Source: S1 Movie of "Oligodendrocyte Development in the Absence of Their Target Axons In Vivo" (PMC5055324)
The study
The authors film cells of the oligodendrocyte lineage in living, anaesthetised zebrafish larvae. They compare wild-type siblings with kbp (kinesin-binding protein) mutants, in which reticulospinal axons, large axons of the ventral spinal cord, do not grow to full length.

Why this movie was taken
It is the representative wild-type example for the posterior spinal cord; a separate movie shows a mutant. The larva is Tg(olig2:EGFP; sox10:mRFP). Green is cytoplasmic EGFP, which marks the band of motor neurons and pMN precursors in the ventral spinal cord as well as oligodendrocyte precursor cells (OPCs). White is membrane-tethered mRFP, which shows cell outlines and processes. Within the spinal cord, cells with both colours are oligodendrocyte-lineage cells. Single panel, lateral view, anterior left, dorsal up. Each frame is a maximum projection of a confocal z-stack through the cord, one every 14 min, starting at about 60 hours postfertilization; the printed clock runs from 0 to 882 min. No scale bar is visible.

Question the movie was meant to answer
How do oligodendrocyte-lineage cells behave over this period in the wild-type posterior spinal cord, in position, number and shape?

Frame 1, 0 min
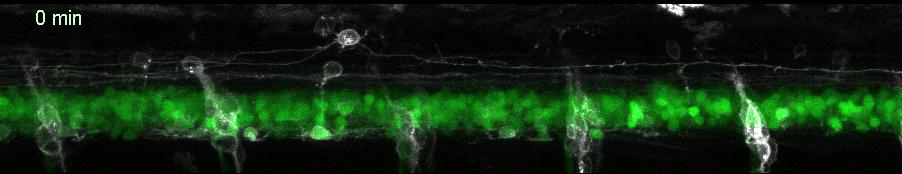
The system is the posterior spinal cord of a wild-type larva as it begins to supply its axons with myelinating glia. The pMN domain makes motor neurons first and then oligodendrocyte precursor cells (OPCs), and both lie within or beside the dense olig2:EGFP band. In other zebrafish work, OPCs leave this domain, migrate ventrally and dorsally, divide, probe axons with motile processes and, on differentiating, wrap them. Their major early targets, the reticulospinal axons, are unlabelled here. They are presumably present in this wild-type cord, which sets the baseline for asking what OPCs do when those axons are missing.

At about 60 hpf the lineage seems to be at an early stage. A few EGFP-bright somata with mRFP-labelled membrane sit along the ventral edge of the band, and fine membrane processes run along that margin, so the first OPCs have probably settled ventrally. I see no clear double-labelled cell in the dorsal cord and no obvious sheaths.

Not all sox10 signal is oligodendroglial. The segmentally repeated clusters crossing the band are probably neural crest-derived sensory ganglia and nerve-associated glia outside the cord. The dorsal cells without evident EGFP, one with long longitudinal processes, are more likely neurons.

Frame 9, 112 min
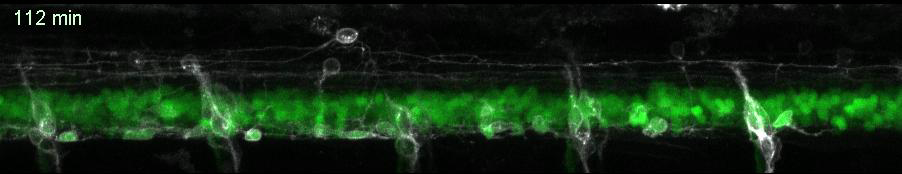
OPCs are now actively colonising the ventral cord, both by dropping out of the pMN band and by moving along its length. Between the first two clusters, two EGFP-positive cells low in the band settle onto the margin: one by 70 min beneath a brighter band cell, the other just behind the first cluster by 98 min. Both are soon outlined by mRFP membrane, so emergence from the band is directly visible.

The clearest lengthwise mover lies beside the fourth segmental cluster. It starts rounded, extends a process posteriorly along the ventral margin by 42 min, then shifts its soma by more than a cell length between 56 and 70 min. By 112 min what is probably the same cell has rounded up posteriorly, with clear mRFP membrane. Process first, soma second suggests the saltatory migration described for cultured OPCs (PMC3648797), with the process probing and perhaps anchoring before the cell body is pulled forward. The final rounding could be a pause or preparation for division; no daughters are visible yet.

Elsewhere, one ventral soma flattens and shifts posteriorly, while another stays rounded in place. I still see no dorsal OPCs or clear sheaths.

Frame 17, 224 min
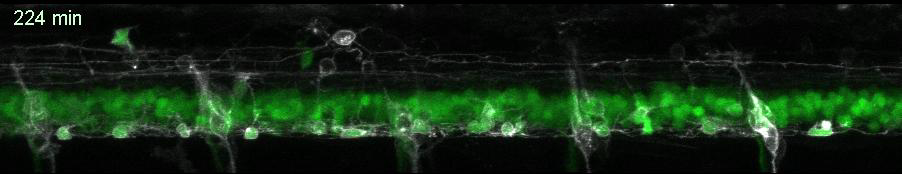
OPCs now colonise the dorsal cord as well as the ventral margin. Between the first two clusters, an EGFP-positive cell breaks through the dorsal edge of the pMN band at 140 min and lies among the dorsal fibres by 154 min, trailing a process back toward the band; by 224 min it sits further dorsal and anterior with several short processes. A dimmer cell surfaces between the second and third clusters at 168 min, climbs more than a cell length by 182 min, then moves little. Another dim cell surfaces behind the second cluster by 196 min and stays near the band. Departure from the band is therefore the visible source, and branching suggests probing of new surroundings, perhaps of axons.

Ventrally, an EGFP-bright cell behind the fifth cluster descends from the band to the margin, then travels posteriorly along a path where membrane processes already extended, again process first. Another OPC passes beneath the fourth cluster. The earlier rounded cell moves on posteriorly, but a second profile overlaps it from about 154 min, and at 196 min two somata lie apart with a compact mRFP-bright body between them. A division and a passing neighbour both remain possible. Several anterior ventral OPCs hold position.

A cell rounds up within the fifth cluster (154–168 min), then changes shape; this may be a division of probably peripheral cells, not OPCs. I see no sheaths.

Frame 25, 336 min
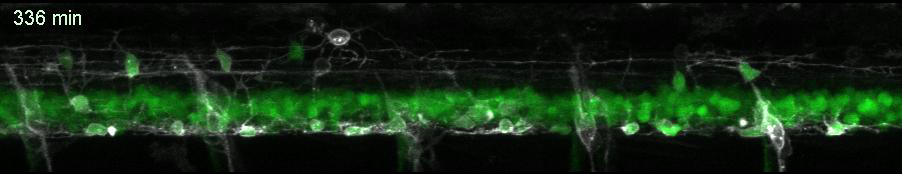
Recruitment of OPCs into the dorsal cord now speeds up, and several separate cells leave the pMN band. Beside the fifth cluster, a cell turns upright at the band by 238 min and reaches the dorsal longitudinal fibres by about 280 min, then slows. Further anterior, another stretches dorsally, extends a fine process toward the same fibres by 322 min, and frees its soma by 336 min. A third climbs beside the second cluster by 294 min, and a dim fourth rises from the band behind the first cluster between 308 and 336 min. Process first, soma second therefore applies dorsally too.

Dorsal migration is reversible: the branched cell between the first two clusters sends a process ventrally by 266 min, then its soma follows back toward these fibres. OPCs are probably sampling axons there, perhaps guided by contact.

Near the first cluster, a ventral OPC stretches upward and apparently re-enters the band's level, so the margin may also supply dorsal cells. Compact mRFP-bright bodies beside some ventral OPCs could be membrane blebs or dying-cell fragments. I see no clear OPC division or sheaths.

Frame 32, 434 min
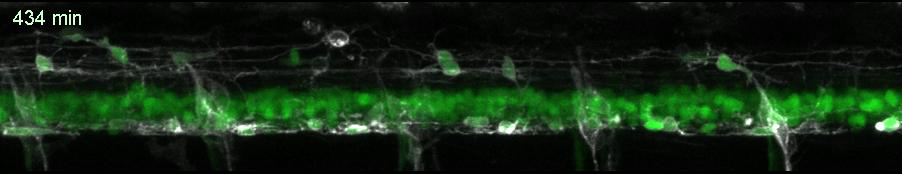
Supply of OPCs to the dorsal cord continues, raising the EGFP-positive cells there from about six to nine. Three new arrivals account for this without visible division. Two leave the pMN band side by side between the third and fourth clusters by about 392 min and reach the dorsal fibres by 420–434 min. The cell near the first cluster first extends a dorsal process, then climbs through the band to those fibres, supporting the ventral margin as a second source. Once dorsal, OPCs redirect: those near the second and fifth clusters elongate along the fibres, while another climbs further and then partly returns.

Ventrally, short straight mRFP-bright segments appear at and just anterior to the third cluster from 378–406 min and still lie there at 434 min. These are the first candidate sheaths, although bundled processes could look the same.

Many of the compact mRFP-bright bodies now look like membrane gathered at the rear of a moving soma. They trail an anteriorly moving ventral OPC, a climbing cell and the most posterior ventral OPC, which advances posteriorly in steps. Rear contraction is a possible cause. One body beside the fifth cluster instead stays put throughout, separate from the soma below it, so some of this membrane may be shed.

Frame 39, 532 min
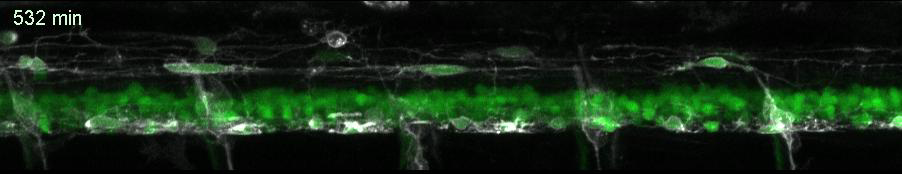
Dorsal OPCs have shifted from colonising the dorsal cord to exploring along its fibres: about ten are now present, and most change orientation. The cell between the first two clusters drops onto the fibres by 462 min, withdraws its ventral side processes, then elongates and glides posteriorly to the second cluster. The upright cell behind the third cluster flattens onto the same fibres by 476 min and barely moves, while its neighbour leaves them dorsally, so attachment is selective or still reversible. Near the first cluster, an EGFP-positive cell with little mRFP rises from the band to just below the fibres by 532 min.

Ventrally, what is probably the OPC that had moved anteriorly past the first cluster now reverses. It lies stretched beneath that cluster at 448 min, then travels posteriorly from 476 min with a bright mRFP cap at its anterior end, the opposite end from before. The gliding dorsal cell and another moving anteriorly also carry rear caps. This strengthens the rear-contraction idea, though myosin is not imaged.

Below the fourth cluster, an EGFP-bright ventral cell stretches anteriorly at 490 min, hops there by 504 min and remains one soma. Paired dorsal bodies at 532 min could be overlap or division. The short ventral membrane lines near the third cluster keep their place, making early sheaths more likely than transient processes.

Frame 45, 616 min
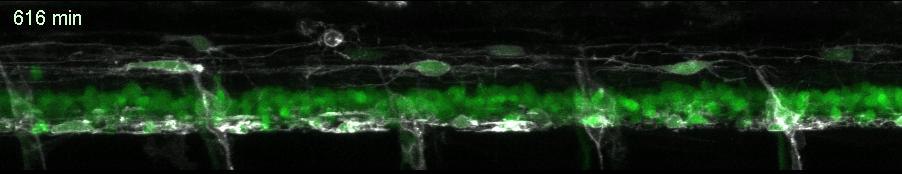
Dorsal OPCs can reverse direction, and the membrane cap marks the new rear when they do. The cell that glided posteriorly keeps its soma at the second cluster until 602 min while an EGFP-containing process still reaches anteriorly. By 616 min the soma is drawn into that process, with a bright mRFP cap at its posterior end. The new front was therefore in place before the cap formed. A ventral OPC behind the first cluster, earlier moving posteriorly with an anterior cap, loses that cap and spreads anteriorly. This fits membrane gathering at whichever end retracts.

Movement remains episodic: the cell before the fifth cluster hops anteriorly by 560 min, then stays and branches, while the one behind the third cluster rounds in place with long processes. A dim dorsal cell travels posteriorly past the fifth cluster. The earlier dorsal pair becomes one profile that exits anteriorly with a rear cap, so overlap explains it better than division.

Ventrally, mRFP-bright parallel contours persist near the third cluster, strengthening the case for early sheaths, though some could be soma outlines.

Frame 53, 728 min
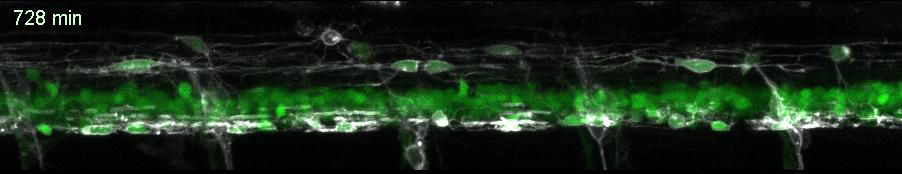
Proliferation now clearly adds to recruitment in the dorsal cord. The OPC behind the third cluster, which had stayed in place, shortens and rounds between 658 and 686 min as mRFP brightens around its edge, and by 700 min it has become two EGFP-positive cells side by side along the fibres. At 714–728 min bright membrane still marks their interface, probably the recent cleavage site. Thin processes remain beside the rounded cell, so mitosis probably did not require full detachment. A ventral OPC below also rounds by 686 min with intense mRFP, but by 728 min it is still a single soma with a large cap, so rounding alone does not prove division.

Recruitment also continues: before the fifth cluster, an OPC leaves the band by 686 min with a bright mRFP cap and reaches the fibres by 714 min. Near the first and second clusters, EGFP-bright cells with little mRFP reach the band's dorsal edge by 728 min. The anterior migrating cell loses its rear cap by 630 min, slows, then settles by about 672 min, so the cap seems tied to active retraction.

Ventrally, straight, mRFP-bright segments become sharper and more numerous between the first and fourth clusters, too elongated for soma outlines. They are probably early sheaths, although wrapping itself is unresolved.

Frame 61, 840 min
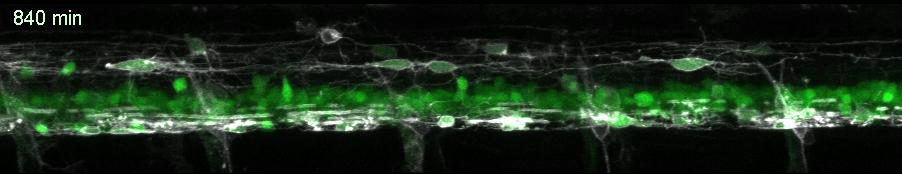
Ventral cells are now probably turning from exploration to myelination, while the dorsal cord still exchanges migrating OPCs. Between the fourth and fifth clusters, irregular membrane around a rounded ventral cell resolves into short segments by 770–784 min and straight, parallel lines by 826–840 min. Behind the fifth cluster, one isolated segment appears within the band at 770 min, roughly doubles in length by 784 min, then lengthens slowly. Such aligned growth suggests early sheaths, perhaps several from one oligodendrocyte between the fourth and fifth clusters, although wrapping and cell ownership remain unresolved. More anteriorly, similar segments lengthen.

Dorsal recruitment is not one-way. Behind the fifth cluster, an OPC descends from 742 min with its mRFP cap trailing dorsally, and spreads within the band by 784 min. A ventral OPC instead climbs at 784 min with its cap trailing ventrally, again placing the cap at the rear. Near the first cluster, an EGFP-bright cell leaves the band and reaches the dorsal fibres by 798 min.

The recent daughters separate by 742 min and elongate nearby, so the division was completed and both persist.

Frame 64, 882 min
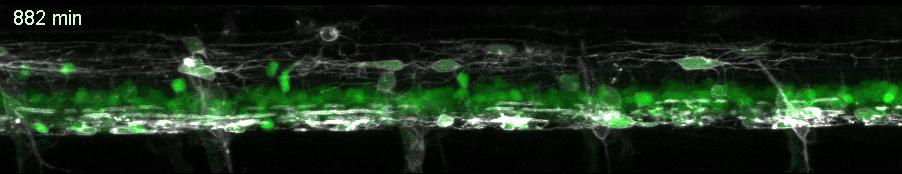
At about 75 hpf, the wild-type cord runs two programmes side by side: OPCs still migrate dorsally, while ventral cells mostly hold position among probable young sheaths. The OPC between the first two clusters lunges posteriorly by 854 min as its small anterior mRFP tip swells into a bright cap, then shortens at 868 min and tilts onward with branched leading processes by 882 min. The cap grows as the trailing end is drawn in, again fitting rear retraction.

Between the second and third clusters, two EGFP-bright cells with little mRFP leave the band between 840 and 882 min. One reaches the level of the dorsal fibres; the other rises as an upright spindle. Their migration makes new OPCs more likely than neurons settling in place.

Near the third cluster, a dim cell above the recent daughters is gone by 854 min as a similar one appears below them. It probably crossed the fibres ventrally, though a new cell leaving the pMN band is not excluded. The daughters remain separate and almost stationary.

The straight ventral segments keep their alignment, including those between the fourth and fifth clusters. This fits young sheaths, but the newest are under two hours old, and zebrafish oligodendrocytes lose most early ensheathments (PMC10198724). Stabilisation, wrapping and compact myelin therefore cannot be claimed here.

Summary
The pMN domain supplies OPCs to a cord whose axons are being supplied with glia. At 0 min, a few OPCs lie along the ventral margin and none is clear dorsally. By 112 min more have dropped from the band onto this margin, and some move along it, often extending a process before the soma follows. Dorsal OPCs appear from 140–154 min, number about six by 336 min and nine by 434 min, then stay near eight to ten. They come from the band and at least once from the ventral margin. Many then align with the longitudinal fibres, pause, glide, reverse or descend, as if sampling substrates. One dorsal OPC divides between 686 and 700 min, and both daughters persist.

Ventral cells gradually change behaviour: short straight membrane segments appear near the third cluster from about 378–406 min, increase sharply after about 630 min and spread posteriorly by 770–840 min. These are probably early sheaths. At 882 min, dorsal cells still migrate and branch while ventral cells mostly hold position, so migration, proliferation and probable myelination overlap in time but differ by region.

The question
The movie answers this partly. Position is clear: OPCs line the ventral margin first (0 min), enter the dorsal cord (224 min) and settle largely along its fibres (532 min). Number rises clearly in the dorsal cord until about 434 min, mainly by migration; later arrivals and one division (700 min) are offset by cells that descend or leave the view. Ventral totals are unreliable because cells overlap one another and the band in projection. Shape diverges: dorsal cells become elongated and branched, whereas ventral cells become surrounded by aligned, sheath-like membrane (728 and 882 min). No ventral OPC is seen breaking into clustered bright fragments, as cells do in the companion mutant movies. Wrapping, target axons and cell ownership remain unresolved. One wild-type larva provides a baseline, but cannot show which behaviours depend on reticulospinal axons.

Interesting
1. Moving OPCs gather mRFP-bright membrane at the rear, and the cap changes ends when a cell reverses, ventrally (392 to 476 min) and dorsally (518 to 616 min). Rear actomyosin contraction could drive this, but cultured OPCs also swell at the front before the soma moves (PMC3648797). I am fairly confident of the pattern, but not the cause. Imaging a myosin reporter every minute, with and without blebbistatin, would test it.

2. The dividing dorsal OPC rounds while thin processes remain beside it, and its daughters stay near the fibres. Contact may persist through mitosis, keeping daughters near the same axons. A ventral OPC rounds at the same time without visibly dividing. The dorsal division is clear, but process ownership is uncertain. Sparse single-OPC labelling with labelled axons would resolve it.

3. Late in the movie, EGFP-bright cells with little visible mRFP sit at or above the dorsal edge of the band (728 and 882 min), and several climb toward the fibres, while EGFP in the band falls by about 30% over the movie. They could be newly emerged OPCs before sox10 reporter accumulates, which their movement favours, or olig2-lineage neurons. I am unsure, and bleaching could contribute to the dimming. Photoconversion, longer tracking and Sox10 and neuronal staining would distinguish these.

